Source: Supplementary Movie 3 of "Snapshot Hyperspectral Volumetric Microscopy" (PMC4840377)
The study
The authors build a microscope with 25 cameras behind different colour filters and compute, from one simultaneous exposure, a 3D volume with an emission spectrum at each point. They try it on simulated data, algae, stained tissue, fluorescent beads and living Drosophila larvae.

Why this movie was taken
It is a test on a living, moving sample. A third-instar larva (elav-Gal4/+; UAS-mCD8-GFP/+) carries membrane-tagged GFP in all neurons. It is pinned on the cover glass to keep it in the field of view, and imaged with a 20x objective and an emission filter passing light above about 510 nm. The left panel is a maximum-intensity projection of the computed volume from one viewing angle; the colours appear to show brightness (dark to yellow-white), but no colour key is given. At right is a plot of intensity against wavelength (400-700 nm), with a green arrow to a point in the volume. The clock runs from 0.0 to 16.0 s at 5 volumes per second; file frames are repeated. Scale bar 300 µm.

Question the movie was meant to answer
How do the shape and position of the GFP signal in the larva change over time, if at all, and what spectrum is recovered at the marked point?

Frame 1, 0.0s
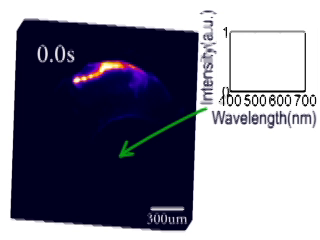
The larva is a soft, fluid-filled tube whose nervous system both drives its movement and is carried along by it. From other work, motor circuits in the ventral nerve cord activate body-wall muscles segment by segment. Because the hemolymph acts as a hydrostatic skeleton, contraction in one region shifts and stretches others, and the cord, tethered by its nerves, slides and bends with them. Here elav-Gal4 drives mCD8-GFP into neuronal membranes, outlining cell bodies, neuropil and nerves. The tag reports where neurons are, not whether they fire, so changes in its pattern should mainly reflect movement. The experiment asks whether a pinned larva, still able to contract and bend, can be followed in 3D with a spectrum at each point.

At the start, the densest neuronal membrane forms a bent band roughly 600 µm long, beaded at one end and thickest near its middle. It is probably central nervous tissue, perhaps cord with brain, though this view does not resolve lobes or segments. Dimmer signal beside it and a faint arc below could be nerves, body wall or autofluorescence. The marked point lies in darkness and its plot shows no visible emission, so no detectable labelled tissue occupies it yet. A single frame cannot show whether the larva is resting or mid-contraction.

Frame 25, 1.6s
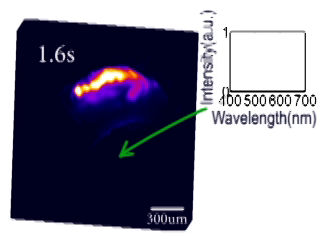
The larva goes from near rest to active movement, probably because body-wall muscles begin to contract and the pressurised hemolymph passes their force to the tissue inside. For about the first second the neuronal band barely creeps. It then speeds up, and by 1.6 s its beaded end has moved roughly 100 µm toward the faint arc, mostly after 1.2 s. The middle travels less, so the band changes shape as well as position, becoming thicker and perhaps slightly shorter. This favours deformation or rolling of the body over simple drift of the whole animal, though no muscle is labelled to confirm it.

The band and the dimmer tissue beside it also brighten, and a hooked extension stands out at the far end. Neurons cannot make and mature that much new GFP in under a second. More likely, movement turns or compacts labelled membranes, or brings them to a depth where they are detected better. The marked point still shows no spectrum, as labelled tissue has not reached it.

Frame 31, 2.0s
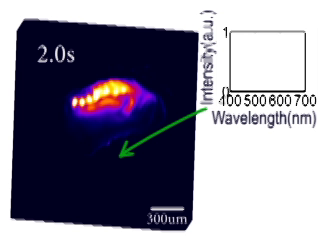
The larva now carries its labelled tissue along almost as one unit, probably because contraction elsewhere in the body pulls or pushes this region against the pin. Between 1.6 and 2.0 s the beaded end, the middle of the band and the faint arc each move roughly 100 µm in the same direction, about 250 µm/s. The middle has stopped lagging, so whole-region displacement now outweighs the local deformation I favoured earlier.

Some reshaping or rolling continues. The beaded end resolves into three spots about 70 µm apart, the middle becomes scalloped, and the tissue alongside brightens into a second, parallel band. Repeated spots could be segmental neural clusters or folds in a compressed body wall, though reconstruction can also add beading. Faint curved lines near the hooked end may trace the body wall or nerves, which makes my central-nervous-tissue identification less certain. The arc approaches the marked point, but no spectrum appears there yet.

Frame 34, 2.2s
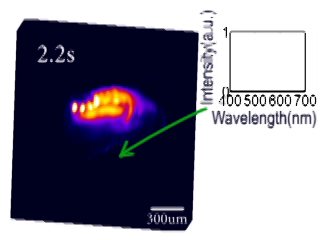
The larva no longer carries this region as one unit: the labelled tissue pivots and probably rolls as it moves, as expected if muscle force acts unevenly around the pinned body. In 0.2 s the middle of the band, the parallel band and the hooked end travel about 60-80 µm toward the marked point, while the beaded end covers only about 45 µm. The end that led at 1.6 s now lags, so the bend flattens while its three end spots keep their spacing.

Brightness also changes unevenly: the parallel band gains while several spots on the main band fade into stripes. Rolling that turns different neuronal membranes into better-detected positions explains this better than any change in GFP. The hook now runs continuously from the main band toward the parallel one, so the two may be sides of one curved or folded structure, possibly body wall, which further weakens my cord identification. The faint arc moves about 55 µm, but the marked point still yields no spectrum.

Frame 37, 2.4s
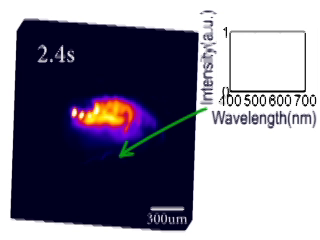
The larva keeps swinging this region toward the marked point, and the pivot is now clearer. Displacement rises along the row of end spots, from about 50 µm at the outermost to 80 µm at the third and fourth, and reaches nearly 100 µm at the hook tip. The beaded end is probably held back by the pin or by stiffer neighbouring tissue, while muscle force and hemolymph pressure carry the rest.

The main band moves about 80-90 µm, but the middle of the parallel band only about 60 µm, so the gap between them narrows and partly fills. The main band's stripes dim and merge into the neighbouring tissue. Continued rolling, or folding of one curved sheet, would explain this, and the shared movement with the hook fits one connected structure.

The faint arc moves about 65 µm, dims, and in projection now lies close beside the marked point. The plot remains empty, so the arc may be too dim, at another depth, or not quite there.

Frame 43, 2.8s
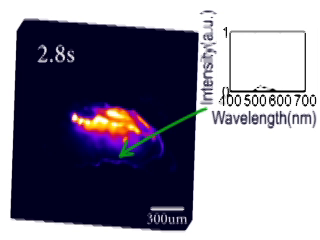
The larva's swing slows while its tissue keeps rolling and unfolding, probably because muscle drive eases or the stretched, pinned body resists more. The outermost end spot advances only about 45 µm in 0.4 s, roughly half its previous speed and mostly in the first half. The bright tissue extends away from the beaded end, and the continuous hook gives way to a separate spot and an oblique streak. Rolling could bring different neuronal membranes into view this way, though nerves and folds cannot be told apart.

The faint arc lengthens, and a thin curved rim appears beyond the streak. Together they look like the edge of one rounded body, so the arc is more likely body wall, carrying peripheral neurites or autofluorescence, than an isolated nerve.

As the arc crosses the marked point in projection, weak emission appears there and then grows, spanning roughly 500-580 nm and peaking near 520-525 nm. This fits GFP behind the emission filter, but at this low intensity autofluorescence could contribute.

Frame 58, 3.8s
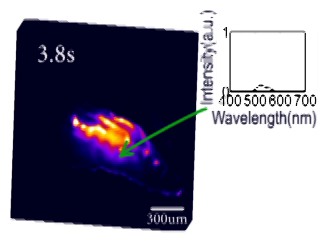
The larva now extends a tapering part of its body, probably as contraction elsewhere pushes hemolymph forward or stretched body wall recoils. Its faint edge lengthens and closes around a narrow tip, which advances roughly 200 µm, faster in the first half, while the outermost end spot creeps only about 40 µm. The taper suggests a head end, with sense organs or autofluorescent mouthparts brightening the tip, but neither is resolved.

Inside, the bright tissue shortens and separates into oblique strands, so it does not simply stretch with the edge. Internal sliding or continued rolling could explain this. The curved rim I called body wall lies well inside the new outline and gives way to compact spots, so it was more likely a nerve or fold, perhaps now seen end-on.

The marked point keeps its weak, fluctuating GFP-like spectrum although the body edge has moved away and diffuse signal overlies it. Diffuse tissue or out-of-focus light now seems a likelier source than the edge.

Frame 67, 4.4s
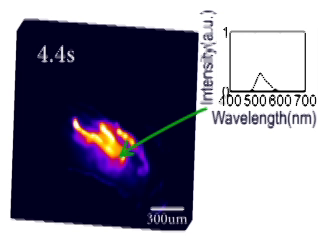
The larva now sweeps its tapering end sideways instead of extending it further, probably by shortening body-wall muscles more on one side than the other, as in the head sweeps of free larvae (PMC3156121). The tip moves about 160 µm by 4.2 s at a fairly steady pace, mostly across the body axis, while the outermost end spot barely shifts. The end-to-tip distance falls only slightly, so the movement is mainly a bend or swing around the region that stays still, which fits the head-end guess. By 4.4 s the tip is hard to follow because it passes behind the scale bar, so its fading says nothing about the animal and its anatomy remains unresolved.

Inside, the labelled strands follow the bend by roughly 70-115 µm. The beads near the still end merge into a smoother strand, as if slack tissue were drawn taut. One compact spot fades and the other joins the curved rim, favouring a continuous nerve or fold seen at changing angles.

As the bright strand reaches the marked point, the signal there dips, then rises to about 0.3, peaking near 520 nm. This supports GFP-labelled tissue as the main source now, whereas the earlier weak signal may still have been diffuse light.

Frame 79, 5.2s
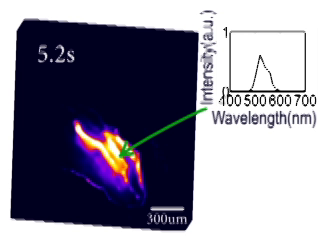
The larva keeps turning its tapering side while the labelled tissue inside slides and unfolds toward it. The faint body edge steepens by roughly 10°, and the long axis of the bright tissue turns by a similar amount, as expected if one-sided muscle shortening or rolling still swings this part of the body. The main strand also reaches roughly 170 µm farther, whereas its trailing end, away from the tapering side, shifts only about 50 µm, so the contents extend or come into view as well as turn. The tapering tip can no longer be seen, probably because it is too faint or has left the imaged region. The rounded outline around the strand ends joins the curved rim, so it is more likely an internal nerve or fold than the head end drawn in.

The curved rim uncurls and straightens mostly by 4.8 s, then adds only a dim, curved tip, while a finer strand ending in a small bead keeps reaching the same way, more slowly. Slack nerves pulled straight would look like this, and nerves running to head sense organs are possible, but a fold is not excluded.

At the marked point, emission jumps to about 0.9, falls below 0.4, then recovers to 0.6. Its peak near 520 nm and longer-wavelength shoulder persist, so varying amounts of GFP-labelled membrane crossing the point explain this best.

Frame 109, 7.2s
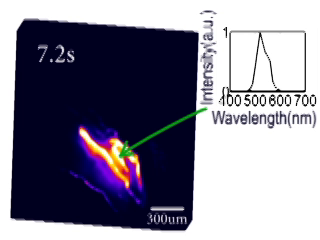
The larva nearly stops its large movements, probably because muscle drive is low while stretched tissue slowly relaxes. Its faint body edge shifts by only about 20 µm over 2 s and keeps nearly the same slope after 5.6 s, while the labelled contents creep a little farther inside it. The trailing end of the main strand moves about 50 µm toward the tapering end, mainly before 5.6 s and again after 6.2 s. The small terminal bead barely moves until about 6.2 s, then advances roughly 45 µm. The main strand straightens while the distance between its ends hardly changes, so it is not simply being pulled taut; a change in tilt or modest shortening fits better.

The neighbouring strand curls into a distinct hook, mainly after 6.2 s. Bending or rolling of one continuous structure would explain this. The rounded outline at the strand ends fades by 6.2 s while the bead and its thread persist, so the bead is probably a separate internal structure, possibly a nerve with a terminal cluster.

At the marked point, emission climbs from 0.6 to nearly 0.9 by 5.6 s, wavers, and reaches full scale at 7.2 s with nearly unchanged shape. More GFP-labelled membrane entering that point explains this better than a new fluorophore.

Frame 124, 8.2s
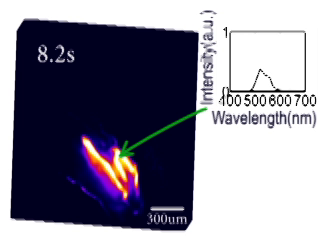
The larva pauses, then starts another movement, probably as muscle contraction elsewhere again pushes or pulls this region against the pin. Its labelled tissue hardly shifts until 7.6 s. The trailing end of the main strand then moves about 75 µm toward the tapering end, while its far end and the terminal bead travel roughly 100 µm. The faint body edge moves about 40 µm the same way, so the body wall takes part. The main strand nearly keeps its length of about 650 µm and turns by only a few degrees, so it is mostly carried and swung rather than contracted.

The neighbouring strand deforms more: its hooked arch narrows and its two limbs separate, consistent with bending or rolling. Its brightening while the bead, its thread and part of the body edge fade favours a change in tilt or depth over a change in GFP.

At the marked point, emission stays near full scale until 7.6 s, then falls to about 0.4 by 8.0 s and levels off, still peaking near 520 nm. This drop coincides with the renewed motion, so GFP-labelled membrane probably slid partly out of that fixed point; bleaching would not explain the brighter strand alongside.

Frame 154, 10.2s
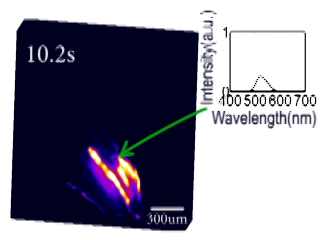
The larva advances in two small steps with a hold between them, probably brief muscle contractions separated by a pause, though recoil against the pin would look similar. The trailing end of its main labelled strand moves about 35 µm by 8.4 s, barely shifts from 8.6 to 9.2 s, then moves about 60 µm by 10.0 s and slows again. The faint body edge shifts in the first step but only about 15 µm during the second, so the contents may partly slide along the wall, although travel along the edge itself would be hard to see. Over the whole interval the trailing end travels about 110 µm, but the far end only about 55 µm and the terminal bead about 40 µm. The strand therefore shortens by roughly 10% in projection and develops bright swellings separated by narrower stretches. Soft tissue compressed along its length could buckle this way, but tilt or uneven reconstruction could also contribute.

The hooked strand shifts in the same direction, and its inner limb thins near the bend. At the marked point, emission rebounds to about 0.7, holds through the pause, then falls to 0.25 as the bend slides past. This reversal strengthens the case that moving GFP-labelled membrane, rather than bleaching, sets the signal; the peak stays between about 520 and 525 nm.

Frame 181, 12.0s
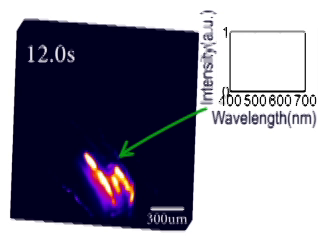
The larva holds still, creeps forward, then swings its tapering side in a fast movement, probably from a new body-wall contraction stronger on one side than the other. The main labelled strand barely moves until 10.8 s, then advances along its length by roughly 50 µm by 11.4 s, with little shortening. Between 11.6 and 12.0 s its far end jumps about 100 µm sideways toward the faint body edge, while the trailing end moves only about 30 µm. The edge itself turns by several degrees in the same step, so the wall is bending or rolling too. The strand shortens by some 10-15% in projection and thickens into fewer, broader segments. Compression or tilt could do this, as the diffuse signal beside it brightens at the same step. The terminal bead fades from view by 11.4 s, probably by moving out of well-detected depth.

At the marked point, emission falls from about 0.3 at 10.4 s to nearly nothing by 11.0 s and stays absent as the hook's bend withdraws. The return to baseline supports the hook's GFP-labelled membrane, not fixed background, as the recent source.

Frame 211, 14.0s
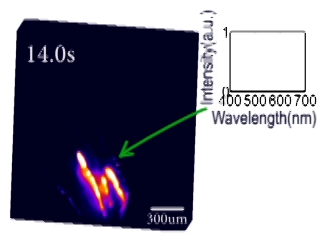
The larva carries its sideways sweep on to about 12.6-12.8 s, lets its tissue lengthen again and then holds nearly still, probably because the contraction behind the swing ends and stretched body wall and hemolymph pressure restore its length. The main labelled strand grows from about 490 to 580 µm in projection, mostly by 12.6 s. Its far end travels roughly 100 µm and its trailing end about 50 µm, while the faint body edge shifts some 40 µm and turns a few degrees the same way, so the body and its contents move together. The broad segments thin into a beaded strand and the diffuse signal on its outer side fades. This reverses the earlier shortening and favours reversible compression or tilt, although out-of-plane rolling could mimic either, and the far end now lies close to the limit of the imaged volume.

From 13.0 to 13.6 s the strands keep their shape. By 14.0 s they creep about 10-20 µm, and the inner limb of the hook and nearby tissue brighten slightly, perhaps a small roll at the start of another movement.

The marked point still yields no spectrum: the hook's bend has shifted sideways without returning to it, and the faint specks close by either miss the point in depth or are too weak.

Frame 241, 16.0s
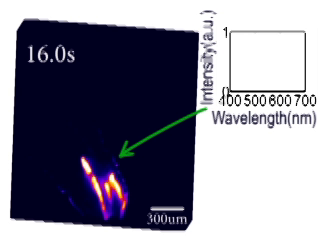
The larva slides its labelled tissue toward the tapering side while its faint edges stay almost still, then settles. The strands move mainly between 14.2 and 15.0 s. The main strand's trailing end advances about 60 µm and the hook's bend about 70 µm, but the main strand's far end moves only about 30 µm, though it lies so near the limit of the imaged volume that some of its travel could be hidden. The faint edge keeps its place and slope, and the specks near the marked point scarcely shift. If these mark the body wall, soft contents are probably pushed past it by contraction or hemolymph flow elsewhere, with slight compression or tilt. In crawling larvae the gut is known to move ahead of the surrounding wall (PMC4959844), but whether this tissue does the same is a guess.

The inner limb of the hook pulls clear of the main strand as the diffuse signal between them fades, and the main strand breaks into a thick end and a thinner length. A small roll or depth change explains this better than real severing.

The marked point stays empty, as the bend has moved farther away. Over the whole movie, its GFP-like spectrum came and went with passing labelled tissue, so these changes report movement, not neuronal firing.

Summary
The larva is a soft hydrostatic body. From other work, motor neurons drive segmental muscles, and hemolymph carries their force through the animal. Here elav-Gal4 puts mCD8-GFP on neuronal membranes, so the signal reports tissue position, not firing.

The larva starts almost still, then swings its labelled tissue rapidly, probably by contracting against the pin, from about 1.2 to 2.4 s. It extends a tapering part by 3.8 s and sweeps it sideways until 4.2-4.4 s, after which the tip is lost from view. Body edge and contents keep turning until about 5.6 s. Smaller movements alternate with holds until 7.6 s, when stronger motion resumes. Steps follow until 8.4 s and at 9.2-10.0 s. A swing from 11.6 to about 12.6 s first shortens the main strand, which lengthens again by 12.6 s. Internal tissue shifts at 14.2-15.0 s, then settles.

Contraction, recoil and rolling all fit. Muscles are unlabelled, so their separate contributions, and the strands' anatomy, remain unresolved.

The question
The movie answers clearly that the labelled tissue moves and changes its projected shape. A bent band (0.0 s) becomes compact and folded (2.4 s), separates into strands (4.4 s), then forms a straight strand beside a hook (10.2 and 16.0 s). The long axis of the bright tissue turns by about 70° overall, and the faint body edge by about 30° after 3.2 s, so much of the change is the body region swinging. If tracked correctly, the first beaded end travels about 700 µm overall. True deformation versus rolling is answered only partly, because one viewing angle is shown.

The marked point gives a GFP-like spectrum, peaking at about 520-525 nm and, when bright, spanning roughly 480-585 nm. It appears weakly at 2.6-2.8 s, reaches full scale near 7.2 s and disappears by 11.0 s. Signal below the filter's 510 nm limit suggests that the recovered curve is broader than the true emission. Its shoulder varies slightly, as it does at one point in the paper's bead movie, so small shape changes need not be biological. One filtered spectrum does not exclude autofluorescence.

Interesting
First, the larva moves in irregular bursts separated by holds (for example 7.6-8.4, 9.2-10.0 and 11.6-12.6 s). This could be struggling, interrupted crawling or elastic recoil. I am confident of the timing but not the cause. Muscle calcium imaging and temporary motor-neuron silencing would separate active from passive movement.

Second, inner tissue shifts while the faint edge stays nearly still (14.2-15.0 s), and perhaps in the step at 9.2-10.0 s. The viscera or nervous system may slide within the body wall; in crawling larvae the gut moves ahead of surrounding tissue (PMC4959844). I am moderately confident of relative motion, but rolling could mimic it. A separate body-wall marker tracked in 3D would test this.

Third, the bright strands form a long length and a neighbouring hook, without resolved brain lobes. They may be cord and nerves. Commonly used elav-Gal4 lines differ in how well they match Elav protein (PMC7583314), so salivary gland with off-target expression, or autofluorescent gut, is a possible guess. My confidence in any identity is low. Dissection with neuronal and gland markers, plus a larva without GFP, would decide.

